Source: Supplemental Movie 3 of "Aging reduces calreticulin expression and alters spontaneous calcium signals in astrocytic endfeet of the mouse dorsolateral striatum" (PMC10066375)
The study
The authors image acute brain slices from the dorsolateral striatum of young, middle-aged and aging C57BL/6J mice. They compare calcium signals in astrocytic endfeet, the parts of astrocytes that ensheathe blood vessels, and test which calcium sources these signals use.

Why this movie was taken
It is the aging-mouse (20–30 months) example, matched to the file from its number, the text and the frame labels. Astrocytes express the membrane-tethered calcium sensor Lck-GCaMP6f from an injected AAV (apparently the grey signal here; brighter when calcium rises). Red is fluorescent tomato lectin labelling blood vessels. Single panel, confocal, 40x objective, 1 frame per second. The label reads "Spontaneous" at the start (normal bath solution) and "Zero Ca2+" at the end (bath solution with calcium chloride omitted). The printed clock runs from 0 to 201 s; whether the two conditions were filmed without a gap is not stated. Scale bar 15 µm.

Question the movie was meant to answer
What calcium activity occurs next to the labelled vessel, where and when, and does it differ between the two bath solutions?

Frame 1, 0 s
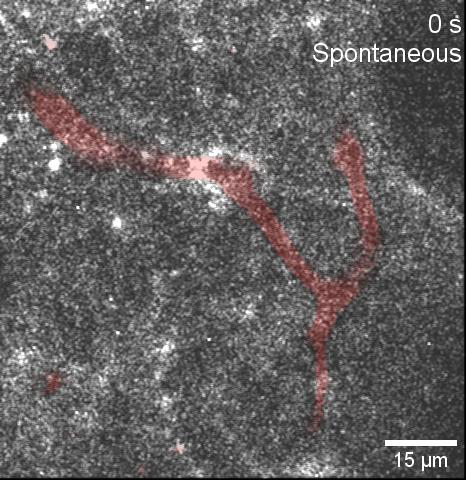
In this aged striatal slice, astrocytes spread fine processes through the neuropil and press flattened endfeet against a branching vessel, which the lectin outlines. Its limbs are mostly about 4–7 µm wide and the stem narrower still, so it is probably a capillary, and in a slice it carries no blood flow. In other work, endfeet cover much of the outer surface of brain vessels (PMC9016339), help control water, potassium and metabolite exchange, and may influence vessel tone. Their calcium can rise through release from internal stores, such as the ER via IP3 receptors, or entry across the plasma membrane. Lck-GCaMP6f sits at that membrane, so it reports calcium just beneath it. Omitting bath calcium later will test how far the signals depend on entry, although prolonged removal can also deplete stores.

At the start, in normal bath, the strongest perivascular signal flanks the vessel at its bend and overlaps the lectin there, as expected if an endfoot wraps this stretch. The limbs toward the branch point have only dim borders, and the surrounding neuropil gives a diffuse, uneven signal. The bright patch could be an endfoot already high in calcium, or one with more sensor or membrane; only change over time can separate these. The small isolated bright spots could be process microdomains or, in old tissue, autofluorescent lipofuscin.

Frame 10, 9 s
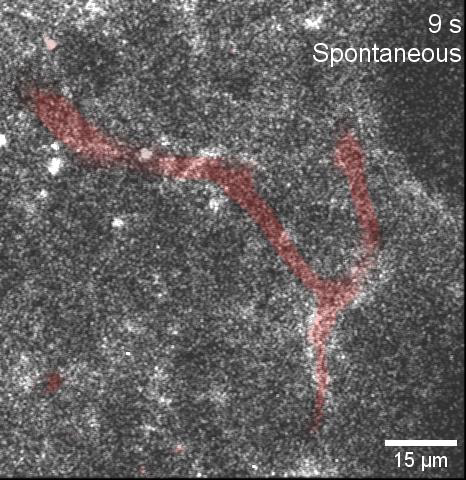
The endfeet along this vessel are active independently, with one calcium event ending as another begins. At the bend, the Lck-GCaMP6f signal fades over 9 s to about a third of its starting rise, while the lectin outline stays in place. Much of that patch was therefore elevated calcium, now probably being cleared by pumps into the ER and out of the cell. A small spot below the bend persists and may be lingering calcium or dense sensor.

Two separate foci then light up on either side of the branch point. Just below it, calcium rises on the upper stem at 2–3 s and along a strand beside the stem, and the middle of the stem joins abruptly at 8–9 s. About 15 µm away, on the inner side of the neighbouring limb, a second focus appears by about 4 s and spreads down that limb toward the branch, where the two signals meet at 9 s. The limb signal moves at roughly 2–3 µm/s, which would fit regenerative store release or successive local entry; imaging alone cannot separate them. Two foci growing toward each other argue against a single wave leaving the stem. The limb between bend and branch shows no clear travelling front, so the bend and stem events are probably separate, though whether they belong to one astrocyte is unknown.

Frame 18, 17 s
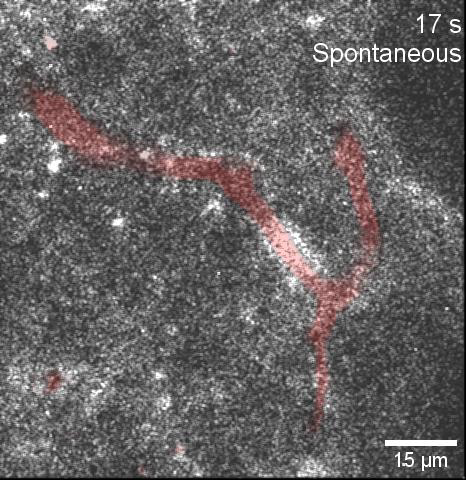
A new endfoot event switches on along the limb between bend and branch point, a stretch that stayed quiet while its neighbours were active. Lck-GCaMP6f first rises by 16 s in the part nearer the branch. One second later it is strong over about 15 µm, flanking the vessel and overlapping it, as expected of endfoot membrane wrapped around the tube. So steep a rise suggests a regenerative burst, perhaps IP3-receptor release, though rapid entry would look similar.

Meanwhile, the stem event subsides over several seconds, with some signal lingering at the branch and lower neighbouring limb. Calcium clearance is therefore slower than this new onset. The new rise begins near that fading territory, so a delayed relay is possible, but the long quiet gap also fits independent firing.

Signal also rises around the small isolated lectin profile by about 12–13 s, then becomes more diffuse. This is probably an endfoot around another vessel cut in cross-section.

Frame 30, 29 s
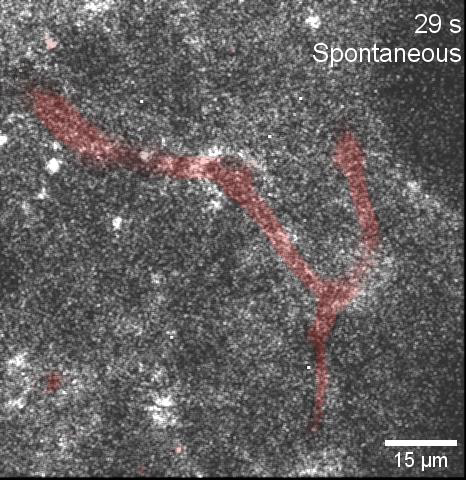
The endfoot on the limb between bend and branch completes its transient, and its signal runs on around the outer edge of the bend, which then fires. On the limb, Lck-GCaMP6f peaks around 18–19 s and falls to about a third of that rise by 29 s. The rise took a second or two and the fall ten or more, as expected if release or entry stops and pumps clear the calcium, although sensor kinetics also shape the decay.

From about 18 s a weaker strand of signal leaves the limb's upper end, follows the outer edge of the bend by 22–24 s, and is still joined to the limb when calcium rises over the adjoining vessel at 28–29 s. It covers about 15 µm in roughly 6 s, or 2–3 µm/s. Calcium or a messenger such as IP3 therefore probably passes from one perivascular territory to the next. In other work, endfeet are joined by connexin gap junctions (PMC8692511), but spread within one astrocyte would look the same, and a separate slow rise at the bend is not excluded.

The lower neighbouring limb fires again from 25–26 s, so sites can fire repeatedly in normal bath. Away from the vessel, a neuropil patch also brightens by 27–29 s, probably astrocyte process activity.

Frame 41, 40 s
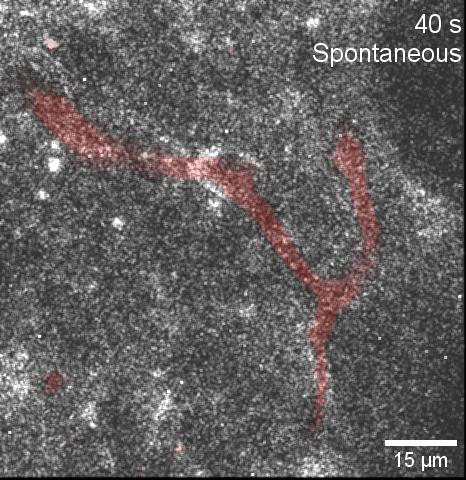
The endfoot at the bend fires its second full transient, and part of the stem then reactivates, so recurrent local activity continues in normal bath. The bend event began on the outer edge, where the strand from the limb arrived. From 29–31 s Lck-GCaMP6f rises steeply over the vessel and on the inner side, as if calcium rose in endfoot membrane around much of the tube. It stays high for several seconds and is clearly weaker by 40 s. The spot below the bend remains, as after the first event.

The limb between bend and branch falls to its dim border by about 33 s. The lower neighbouring limb fades more slowly, with a small second rise near 36–38 s. At 34–35 s calcium rises along the middle and lower stem, about 26 s after that stretch first fired, while the upper stem just below the branch rises only slightly. The stem therefore probably carries at least two endfoot territories that fire separately. The intervening limb stays quiet, which argues against a wave travelling along the vessel from the bend to the stem.

Beyond the neighbouring limb, a neuropil territory brightens from about 34–36 s, while the earlier neuropil patch broadens and then dims by 40 s, probably separate process activity.

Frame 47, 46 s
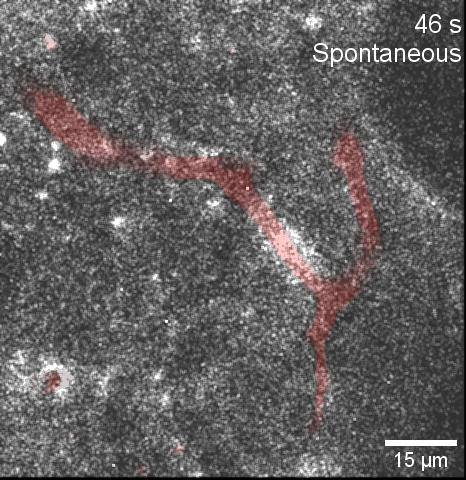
The endfoot on the limb between bend and branch fires its second transient, about 28 s after its first onset, so this territory also recovers and reactivates in normal bath. Lck-GCaMP6f rises faintly mid-limb at about 44 s and brightens at 45 s on the side facing the neighbouring limb. By 46 s it flanks and overlaps the vessel over about 15–20 µm. This repeats the steep first rise, as expected if release or entry reinforces itself once triggered; refilled stores or recovered channels could set the interval.

The bend's transient has largely faded by 43–44 s. The new rise starts some way along the limb with no front joining them, so a local trigger is likelier than a spreading wave. The stem signal also dims.

By 44 s, calcium rises around the isolated lectin profile, now as a partial ring. That strengthens the reading of an endfoot around a cross-cut vessel. At over 50 µm away, its near-simultaneous firing is probably coincidence.

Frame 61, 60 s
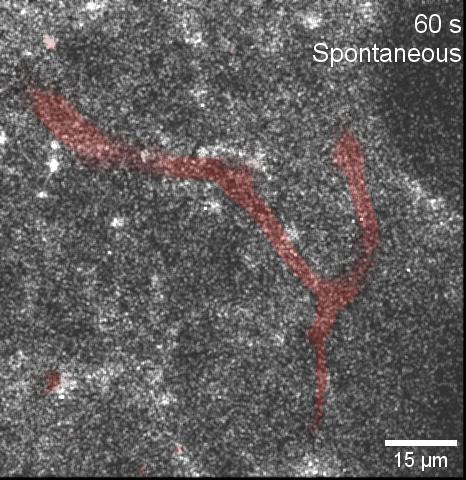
The endfoot on the limb between bend and branch completes its second transient, and the outer edge of the bend begins to reactivate. On the limb, Lck-GCaMP6f stays near its peak from 46 to 50 s, having extended toward both bend and branch, then falls over about 10 s to a small remnant on the side facing the neighbouring limb. This closely repeats the first transient's fast rise and slow decay, so this territory probably re-engages the same release or entry and clearance machinery each time.

From about 57–59 s calcium rises along the bend's outer edge, reaching roughly 10–13 µm by 60 s. Its previous event also started there, suggesting a preferred initiation site. The outer edge again follows the limb, but about 13 s after limb onset rather than about 5 s, and this time no continuous strand joins the two. The link seen after the first limb event is therefore not obligatory.

The ring around the cross-cut vessel fades between 50 and 55 s while adjacent neuropil about 12 µm away stays bright until about 53 s, possibly reflecting spread into connected astrocyte processes.

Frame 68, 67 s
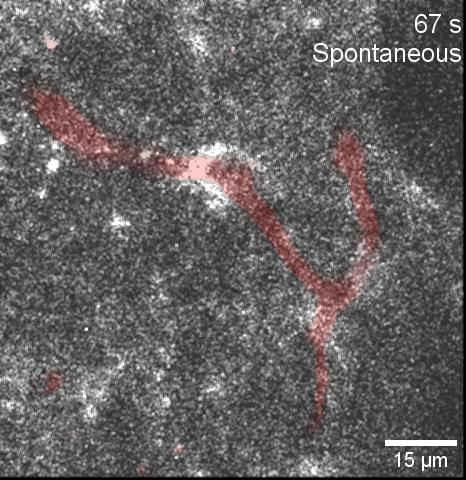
The bend endfoot goes from a local rise to a full transient, its third high-calcium episode in normal bath. Lck-GCaMP6f stays confined to the outer edge until about 64 s, then brightens over the vessel at 65 s and along the inner side by 66–67 s. The previous event followed the same order, strengthening the case for an initiation site on the outer edge. The slow start and steep finish suggest calcium must cross a local threshold before release or entry reinforces itself. The inner signal now merges with the persistent spot below the bend, which may therefore be sensor-rich membrane of this endfoot. About 20 µm out in the neuropil beyond the bend, a patch brightens at 66–67 s, possibly in a process of the same astrocyte.

The upper stem fires by 63–64 s, about 60 s after that stretch last fired, while the middle stem that was active near 35 s stays quiet. The lower neighbouring limb joins at 67 s. This upper-stem-then-limb order recalls the first event and hints at coupling, although the branch point between them is only dimly raised. The limb between bend and branch remains quiet, so the near-simultaneous bend and stem events probably reflect chance or shared input rather than a wave along that limb.

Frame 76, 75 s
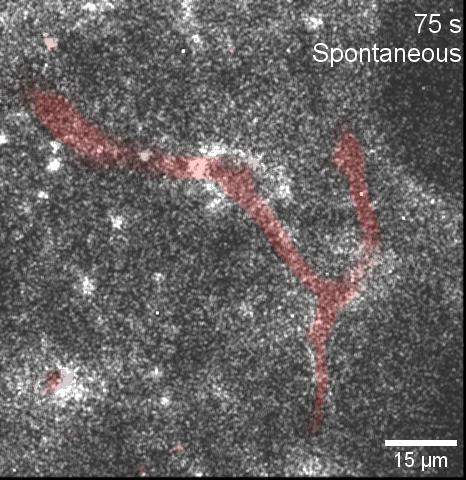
The endfoot around the cross-cut vessel fires again as the bend endfoot clears its third transient. By 70 s Lck-GCaMP6f rises steeply on one side of the small lectin profile, and it remains high as a partial ring through 75 s. This is its third rise, after those near 12 and 44 s, so endfeet on separate vessels share recurrent activity in normal bath. Neuropil about 13 µm away was active from 62 s, and its signal shifted steadily toward the vessel until it reached the ring, so the spread from endfoot to processes suggested earlier cannot be the only order. Processes may also trigger the endfoot.

At the bend, calcium stays high until about 71 s, then falls first on the inner side and over the vessel, while the outer edge lingers. From 73 s a patch grows where the outer edge meets the adjoining limb, and by 74–75 s the limb itself brightens, first at its end nearest the bend, possibly starting a third transient about 30 s after its last onset. The neighbouring limb peaks near 68–70 s and declines only slowly. The upper stem also remains raised, and at 75 s calcium begins to rise in the middle stem below it.

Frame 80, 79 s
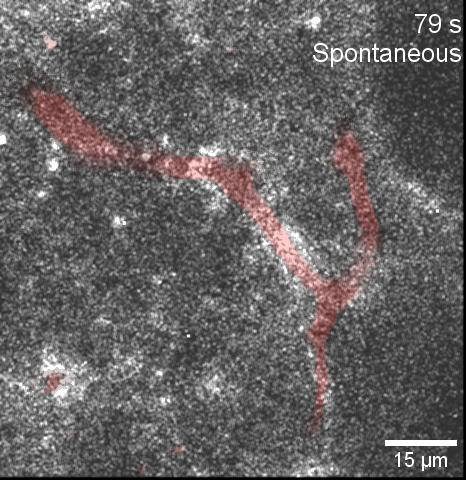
The endfoot on the limb between bend and branch fires its third full transient, confirming the tentative start at 75 s. Lck-GCaMP6f rises first at the limb's bend end, next to the patch on the outer edge, then jumps along the whole limb at 76 s, flanking and overlapping the vessel, and remains high at 79 s. The first transient began nearest the branch and the second mid-limb, so this territory has no single start point. Here the order suits a local relay from the bend side, reversing the direction seen after the first limb event.

The three steep onsets, near 16, 45 and 75 s, are still about 30 s apart, while their timing relative to the bend events varies. A local recovery cycle, perhaps store refilling or recovery of IP3 receptors, could therefore decide when the limb can fire and a neighbour where it starts, though three events are few.

Calcium continues to clear at the bend, though a bright outer edge remains. Around the cross-cut vessel it is still rising, peaking near 78 s, and along the middle stem it stays raised after starting at 75 s. Beyond the neighbouring limb, a narrow neuropil strip brightens by 78–79 s, probably an astrocyte process.

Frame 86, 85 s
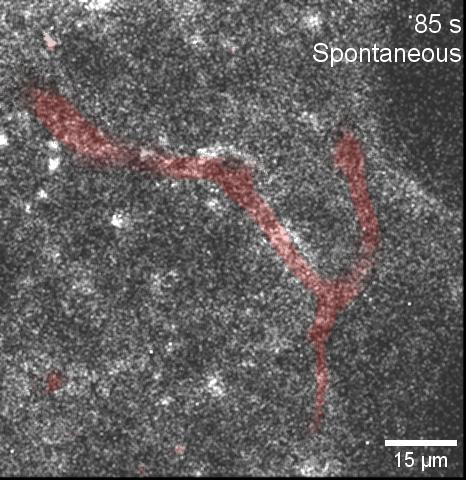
Endfeet on both vessels are clearing calcium, and the only new spread is along the stem. Around the cross-cut vessel, the Lck-GCaMP6f ring is still bright at 79 s but sinks nearly into the neuropil by 82–83 s, ending an event of about 13 s. On the limb between bend and branch, the third transient declines over several seconds, leaving a thin remnant on the side facing the neighbouring limb. The second transient left its remnant on the same side, so membrane there probably holds more sensor or clears calcium more slowly.

The stem signal, which began in the middle stretch, moves away from the branch: the middle dims while the far end brightens until 82–83 s. Calcium or a messenger probably spreads slowly along endfoot membrane there.

At the bend, signal over the vessel fades while the outer edge stays bright, becoming a narrow arc by 84–85 s. This is the proposed initiation site, so the arc could be lingering calcium or a new local rise still below threshold.

Neuropil between the cross-cut vessel and the stem, and another patch about 23 µm from the cross-cut vessel, also brighten from 80–82 s, probably as microdomains in astrocyte processes while the endfoot recovers.

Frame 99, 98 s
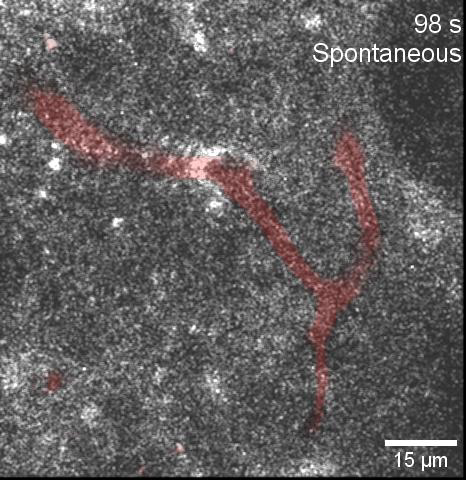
The bend endfoot starts its fourth high-calcium episode in normal bath. The outer-edge arc left at 85 s never disappears and stays largely confined for over 10 s. By 96 s Lck-GCaMP6f rises slightly over the adjoining vessel, and by 98 s it is strong across about 8 µm of the vessel and appears on the inner side. The outer edge leads for a third time, consistent with local calcium creeping toward a threshold for regenerative release or entry, although dense sensor could contribute to the arc.

The steep phases, near 29, 65 and 96 s, are about 31–36 s apart, while their lag behind the limb onsets has grown from about 13 to 21 s. This favours local recovery over a fixed relay. The limb's remnant clears by about 89 s, and the stem stays quiet.

Beyond the neighbouring limb, the neuropil strip gives way to a broader patch by 92 s, strongest around 94–96 s, probably as more astrocyte processes become active.

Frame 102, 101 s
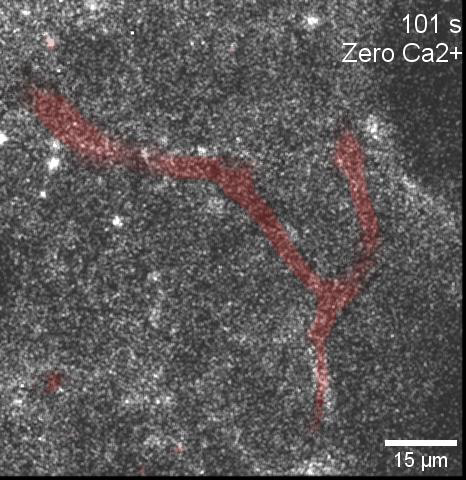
The bend endfoot completes the spread of its fourth transient by 100 s. Lck-GCaMP6f strengthens on the inner side at 99 s and then flanks and overlaps the vessel, again after the outer edge led. A neuropil patch about 20 µm from the stem also brightens at 99–100 s, probably a process microdomain.

At 101 s, the first zero-calcium frame, the bend is dim, the neuropil pattern differs throughout, and the overall signal is about 6% lower. Earlier transients took about 10 s or more to clear, so this one-second loss almost certainly marks a cut between recordings rather than an instant effect of calcium removal. How long the slice spent in the new bath is unknown.

The endfoot along the lower stem shows brighter borders, and a patch lies beside the upper neighbouring limb; one frame cannot establish either as activity. The spot below the bend looks faint here, but no more than its usual frame-to-frame noise allows, so it does not tell whether raised calcium or dense sensor keeps it visible. Several isolated spots away from the vessel remain, which fits lipofuscin or stable sensor clusters.

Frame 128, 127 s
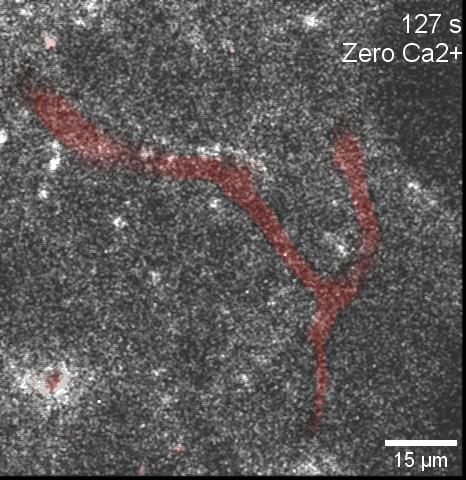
Endfeet still generate calcium events in the zero-calcium bath, which favours release from internal stores over a strict need for entry. Around the cross-cut vessel, Lck-GCaMP6f is low until 110 s. By 114 s a patch is bright just beside the lectin profile, and from 118 s a second one rises on its opposite side. The two merge into signal surrounding the profile at 122–123 s, strongest near 125 s and still high at 127 s. Calcium probably rose first in adjoining processes or endfoot sectors, then recruited membrane around the tube, more slowly than the earlier steep onset there.

The bend, quiet at first, brightens dimly from about 118–120 s, and by 123–127 s along about 13 µm of its outer edge, its usual initiation site, so that site survives the bath change. The limb between bend and branch stays quiet, so the outer edge can start without it. The lower neighbouring limb fires from about 111 s and fades by 120 s, weaker and shorter than before, while the stem borders fade. A spot on the inner side of that limb, where its first event also started, lights up at 113 s and stays bright, probably an astrocyte process feeding it. Residual calcium may remain without a chelator, so entry is not excluded.

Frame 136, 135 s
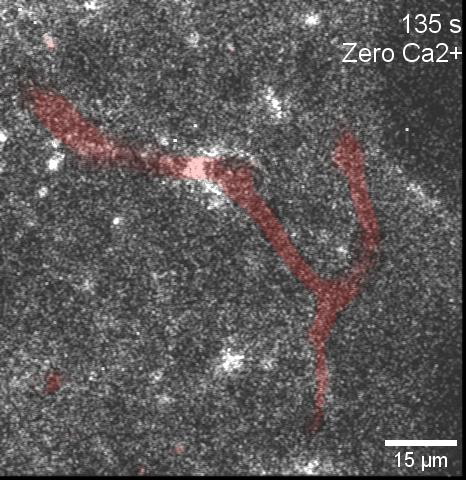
The bend endfoot fires a full transient in zero-calcium bath, with the same sequence as in normal bath. Lck-GCaMP6f stays mostly on the outer edge through 128 s, then jumps within a second, so that by 130 s it is strong over about 5 µm of the vessel and on the inner side, and it remains raised at 135 s. The outer edge leads by about 9 s, so local build-up and regenerative spread do not need normal bath calcium. Store release, perhaps through IP3 receptors, is the likeliest source, though residual entry remains possible.

Around the cross-cut vessel, the ring dims from 128 s and is nearly gone by 132–133 s, close to its earlier clearance, so calcium removal still works. The middle stem also fires, from about 129 s, peaking at 130–132 s and fading over the next few seconds, on the same stretch as near 35 s but more weakly. The limb between bend and branch stays quiet, again arguing against a wave along it.

Neuropil patches also light up, about 18 µm from the stem by 130 s and beyond the bend by 134 s, so astrocyte processes probably remain active too.

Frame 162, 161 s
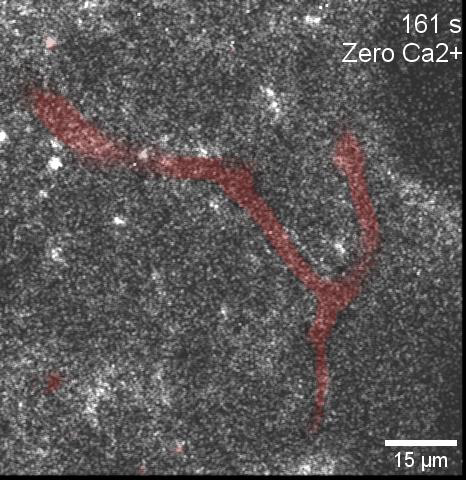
The bend endfoot clears its zero-calcium transient while a longer event runs in nearby astrocyte processes. Lck-GCaMP6f is still high over the vessel at 139 s, weak by 144 s and near baseline by 151 s. It falls to half about 13–14 s after onset, much as in normal bath (13–15 s), so clearance is not visibly slowed. A small outer-edge signal and the spot below the bend remain.

About 12–15 µm beyond the bend, the neuropil patch swells by 139 s to roughly 6 × 14 µm, then narrows slowly and is faint by 161 s. It outlasts the endfoot transients without visibly reaching the vessel, probably through sustained store release or slower clearance in those processes. The patch near the stem is gone by 144 s, and the far end of the stem brightens briefly at 144–148 s. By 157 s neuropil beside the cross-cut vessel brightens, but no ring forms around it.

The limb between bend and branch has shown no full transient in 60 s of zero calcium, although it fired about every 30 s before. Its events may depend more on entry or entry-fed store refilling than the bend's, but chance or a focus shift remains possible.

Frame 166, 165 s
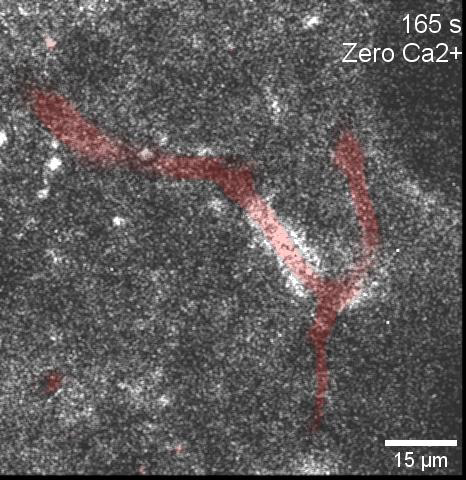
The endfoot on the limb between bend and branch fires its first full transient seen in zero-calcium bath. Lck-GCaMP6f rises mid-limb at 164 s, strongest on the side facing the neighbouring limb, and by 165 s flanks and overlaps about 20 µm of vessel. The steep rise and favoured side match its events in normal bath, so its release machinery still works, probably drawing on stores, though residual entry is possible. My suggestion that this limb's events need entry is weakened. However, at least 60 s of quiet, against about 30 s between earlier events, would still fit slower store refilling.

The lower neighbouring limb leads, brightening at 163 s. Its signal then shifts about 10 µm toward the branch by 164 s and weakens at its starting point. The mid-limb lights up before the stretch joining it to the branch is strong, so a front along the vessel is unlikely. A spot between the limbs, briefly strand-like at 163 s, may be a bridging astrocyte process; shared input or chance would also fit.

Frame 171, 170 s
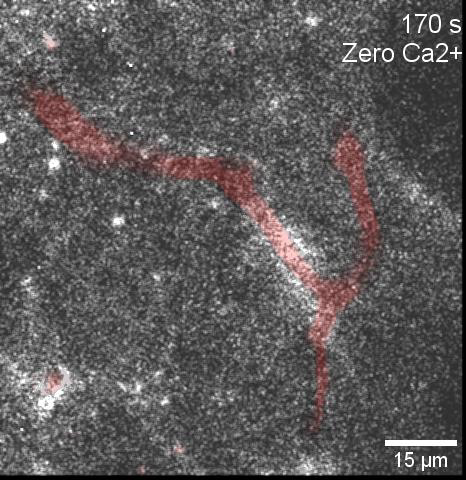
The endfoot around the cross-cut vessel fires its second event in zero-calcium bath while the limb endfoot clears its first. Lck-GCaMP6f is diffusely raised in neuropil beside the small lectin profile by 166–167 s, strengthens against one side of it at 168 s, and forms a partial ring by 170 s. Surrounding processes again brighten first, so they may help trigger this endfoot, probably through store release. Its rises are now about 45–50 s apart, against roughly 26–32 s in normal bath. With the limb's long pause and over 35 s without a new bend transient, this fits slower store refilling without calcium entry, though events are few.

On the limb, calcium declines from about 167 s, lingering on the side facing the neighbouring limb, as before. The lower neighbouring limb fades, while signal reaches the branch and upper stem by 168–170 s. That slow advance suggests local spread between adjoining endfoot territories, or a delayed separate rise.

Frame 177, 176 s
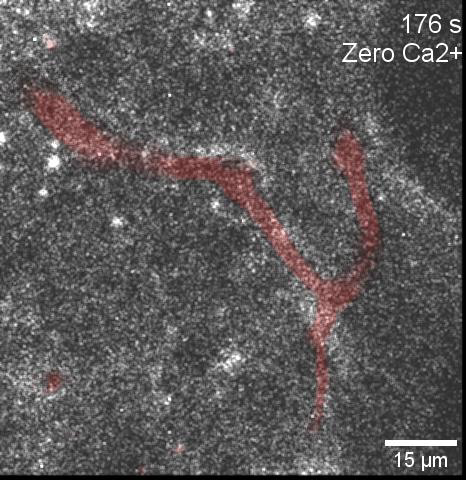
The bend's outer edge reactivates in zero-calcium bath as signal spreads to it from the limb, while the limb and cross-cut endfeet clear their transients. From about 168 s a strand of Lck-GCaMP6f leaves the limb's upper end, reaches the outer edge by 171–172 s and forms an arc roughly 10 µm long by 174 s, still joined to the fading limb. It has not spread over the vessel by 176 s. The front covers about 15 µm in 6–7 s, roughly 2 µm/s, repeating the path and pace of the spread after the first limb event in normal bath. Calcium entry is therefore not strictly needed for this relay, which would fit store release with diffusion of IP3 or calcium through one astrocyte or gap junctions. The limb also feeds signal the other way, into the branch and upper stem, where it lingers.

The usual site at the bend is therefore active again about 50 s after its previous rise, against roughly 35 s in normal bath. The limb falls to a faint remnant by 176 s, about 12 s after onset. The ring around the cross-cut vessel declines from 171 s and is faint by 175–176 s, about 10 s after its onset.

A neuropil patch about 18 µm from the stem lights up at 173 s and persists. It lies near the 130 s event, so it is probably a recurring process microdomain.

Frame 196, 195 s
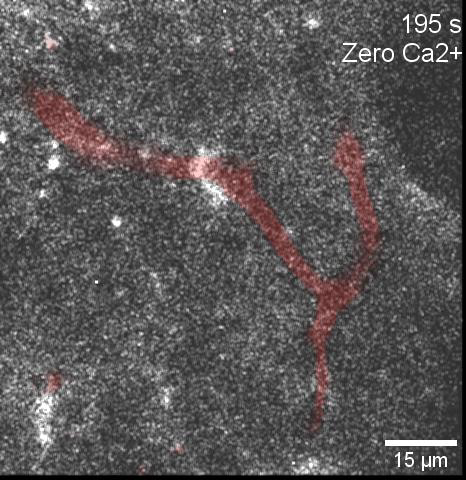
The bend endfoot first fails to develop a full transient, then fires one in zero-calcium bath. The outer-edge arc seen at 174–176 s shrinks to small spots by about 182–186 s without spreading. At 192 s the bend is still quiet, but by 195 s Lck-GCaMP6f is strong over about 5 µm of vessel and on the inner side, having risen within a second, with only modest outer-edge signal. A rise on the outer edge is therefore neither sufficient nor always needed to start the transient. Its failure would be expected if release must cross a threshold that partly refilled stores make harder to reach. The full transients are now about 65 s apart, against about 31–36 s in normal bath.

Beside the cross-cut vessel, a patch brightens by 189 s and becomes an 11 µm strip with a thin tail by 195 s. It touches the lectin profile without forming a ring, so it is probably an astrocyte process leading to that endfoot. Meanwhile, the branch signal and the neuropil patch near the stem clear by about 186 s, and the limb stays quiet.

